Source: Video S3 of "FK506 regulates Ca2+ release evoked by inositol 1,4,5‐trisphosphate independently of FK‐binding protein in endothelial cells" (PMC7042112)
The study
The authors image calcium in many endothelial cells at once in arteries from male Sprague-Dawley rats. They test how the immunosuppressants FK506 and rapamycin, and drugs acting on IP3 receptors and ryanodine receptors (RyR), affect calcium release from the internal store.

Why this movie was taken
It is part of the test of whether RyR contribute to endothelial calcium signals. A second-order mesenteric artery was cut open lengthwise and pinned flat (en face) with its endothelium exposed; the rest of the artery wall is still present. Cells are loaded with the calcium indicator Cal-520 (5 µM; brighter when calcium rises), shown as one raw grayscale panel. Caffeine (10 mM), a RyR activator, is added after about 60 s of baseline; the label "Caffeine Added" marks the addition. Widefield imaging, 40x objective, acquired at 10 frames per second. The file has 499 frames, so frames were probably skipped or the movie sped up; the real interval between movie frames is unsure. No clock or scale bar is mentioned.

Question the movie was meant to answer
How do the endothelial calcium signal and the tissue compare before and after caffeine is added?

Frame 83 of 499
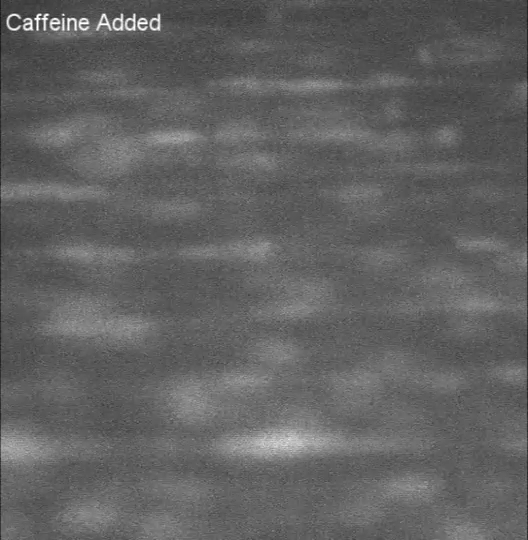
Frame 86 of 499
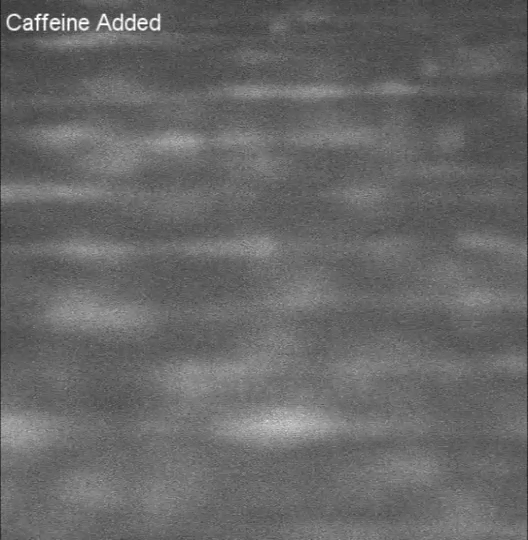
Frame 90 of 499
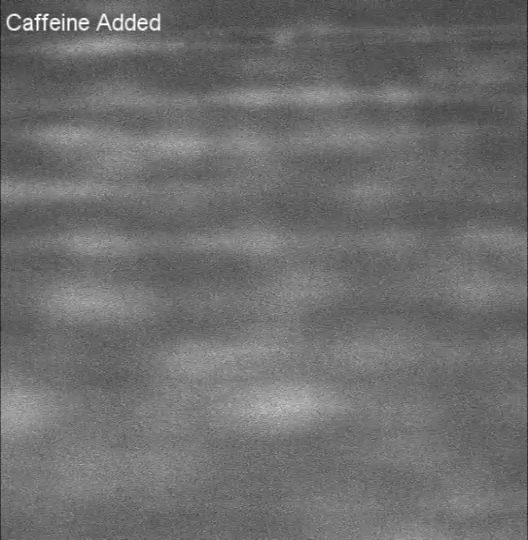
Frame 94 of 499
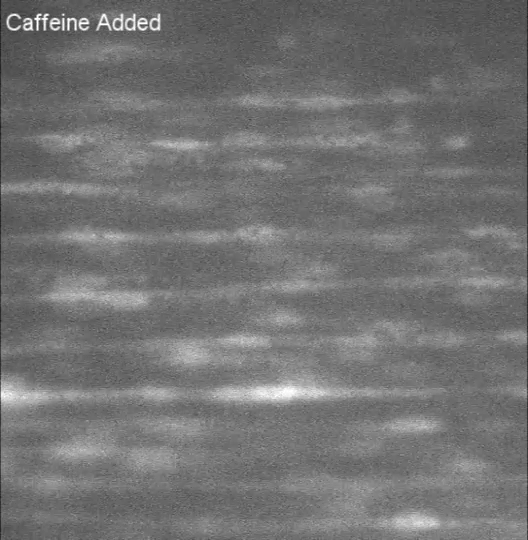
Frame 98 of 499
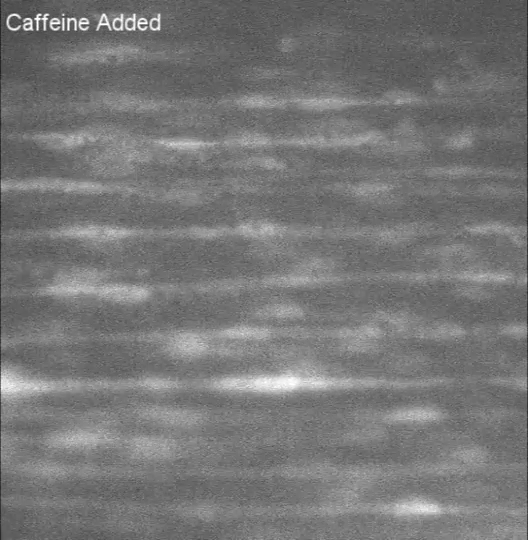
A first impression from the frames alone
The compressed lining forms a roughly regular series of long streaks, suggesting periodic lengthwise folds. Seen: at rest the bright bodies are scattered. As the sheet shortens, many line up into about ten long, thin streaks that cross several cells, with blurred, rounder cells between them. Neighbouring streaks are about a tenth of the field or slightly less apart. They draw closer with contraction and dissolve as the sheet re-lengthens, so they travel with the tissue. Inference: these are crests or side walls of lengthwise folds, where cells are in focus or seen edge-on. The notes inferred folds from neighbouring pairs but did not consider a field-wide spacing. Known: the inner lining of contracted arteries folds lengthwise. A regular spacing could reflect the stiffness and thickness of the internal elastic lamina, and edge-on cells would look brighter without any calcium change.

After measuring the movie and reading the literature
Contracting artery lining shows regularly spaced lengthwise streaks
In one artery shortening to about 60% of its width after caffeine, bright cells of the lining line up into roughly evenly spaced streaks that stay at fixed places in the tissue and then fade, most likely (though not directly shown) because the lining pleats lengthwise.

First the limit: this is one field and one contraction, and no depth stack shows the lining leaving the plane. The only proxy for folding, local stretch alternating with the streaks, did not support it.

Caffeine makes the smooth muscle of this pinned-open artery contract. The endothelial sheet is carried along, shortening across its cells to 0.60 by frames 110-114 and recovering to 0.96. At rest the bright bodies are scattered, with only slight alignment. During contraction they join into long streaks parallel to the cells.

The observation holds. Seven strong streaks lie 37-52 pixels apart, mean 46, with matching autocorrelation peaks. All 8 column blocks show this spacing, and alignment exceeds all 2,000 random shifts. The six central gaps are more regular than 375 random arrangements, but the lower field is tighter and the overall spacing is only roughly regular (CV 0.23).

The refutation named by the first reader was tested. Compressing resting frames, or warping a relaxed frame through a smooth measured deformation, gives no such repeat and less row contrast. That warp matches the real frame imperfectly, so it rejects smooth crowding, not banded in-plane crowding. Defocus is not the cause, since streaks span blurred and sharp frames.

The most informative measurement is that the streaks belong to fixed places in the tissue. My first scale estimate was partly circular, so I repeated it after removing the streaks. 6 of 6 gaps keep their tissue spacing within about 12% over frames 83-150, and their sum stays at 451-458 pixels while the sheet goes from 0.79 to 0.60 and back. At onset (80-82) and late (180) the apparent period is shorter, so constancy is shown only for the main contraction.

Lengthwise pleating of the inner lining explains this best, about 80%. That the elastic lamina is the stiff layer, and the contracted spacing of about 19 um, are inferred; the movie has no scale bar. Elastin or bound dye could add to streak light. No calcium signal is needed: brightness rises 55%, but brightness times scale falls from 80 to 74-75, matching the authors' squeezing explanation.

No other movie contains a contracting sheet; two uncontracted sheets lack the series. Figure 3a shows similar streaks only at maximum contraction, undiscussed in the passages found. Lining wrinkled by its elastic lamina is already described (PMC7487362). What remains new is modest: pleat-like streaks followed live at fixed tissue sites. Repeated contractions with depth stacks and an elastin label would test it.

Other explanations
(1) Flat but banded strain, cells crowding into in-plane lines: about 12%; also gives fixed tissue spacing, and is not excluded without depth. (2) Uniform or smooth flat crowding of scattered cells: about 4%; tested and fails. (3) Endothelial calcium rise confined to streaks: about 3%; total light does not rise after area correction, but local calcium was not measured. (4) Defocus artefact: about 1%; streaks span blurred and sharp frames. Contributor rather than rival: light from elastic lamina or dye bound to it, about 25%; for it, thin continuous lines between cells and dark pits at frames 122-137; no elastin channel. Smooth muscle cells as the streaks are unlikely because they run across this axis (established anatomy).

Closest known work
Nearest, PMC7487362 (opened, passages): says the arterial lumen has a uniform wrinkled surface set by the internal elastic lamina (pig carotid section) and that wrinkle wavelength rises with film thickness in silicone grafts. Same mechanism; not live, en face, or rat mesenteric. PMC7042112 (source, opened): same event and image; no fold interpretation or spacing. PMC3554626 (opened, passages): mesenteric elastic lamina en face, measured only in regions 'free of folding'; folding familiar, no spacing. PMC9903068 and PMC5345132 (opened, passages): arterial movement artefacts and pressurised endothelial calcium imaging; no fold spacing found. PMC12428398 (abstract only, not opened): coarse longitudinal folds in internal mammary elastic lamina. Left as new: following the spacing live through one contraction and showing it stays fixed in the tissue.

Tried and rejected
Optical-flow stretch as a direct fold test: did not support folding, too noisy to refute it. Sharpness as depth evidence: confounded by brightness. Single-streak tracking beyond frame 150: tracks merge or jump and were not used. The first tissue-scale estimate used images dominated by the streaks, so constant spacing was partly circular; repeated with streaks removed, it gave the same scale (0.596 against 0.599 at maximum) and the same conclusion. Chain drift: direct fit of frame 60 to 490 gives 0.939 against 0.958 chained, about 2% error. Using mean brightness as an independent scale gives a slightly shorter period of 70-73 px over frames 82-160. One script failed and was rerun.

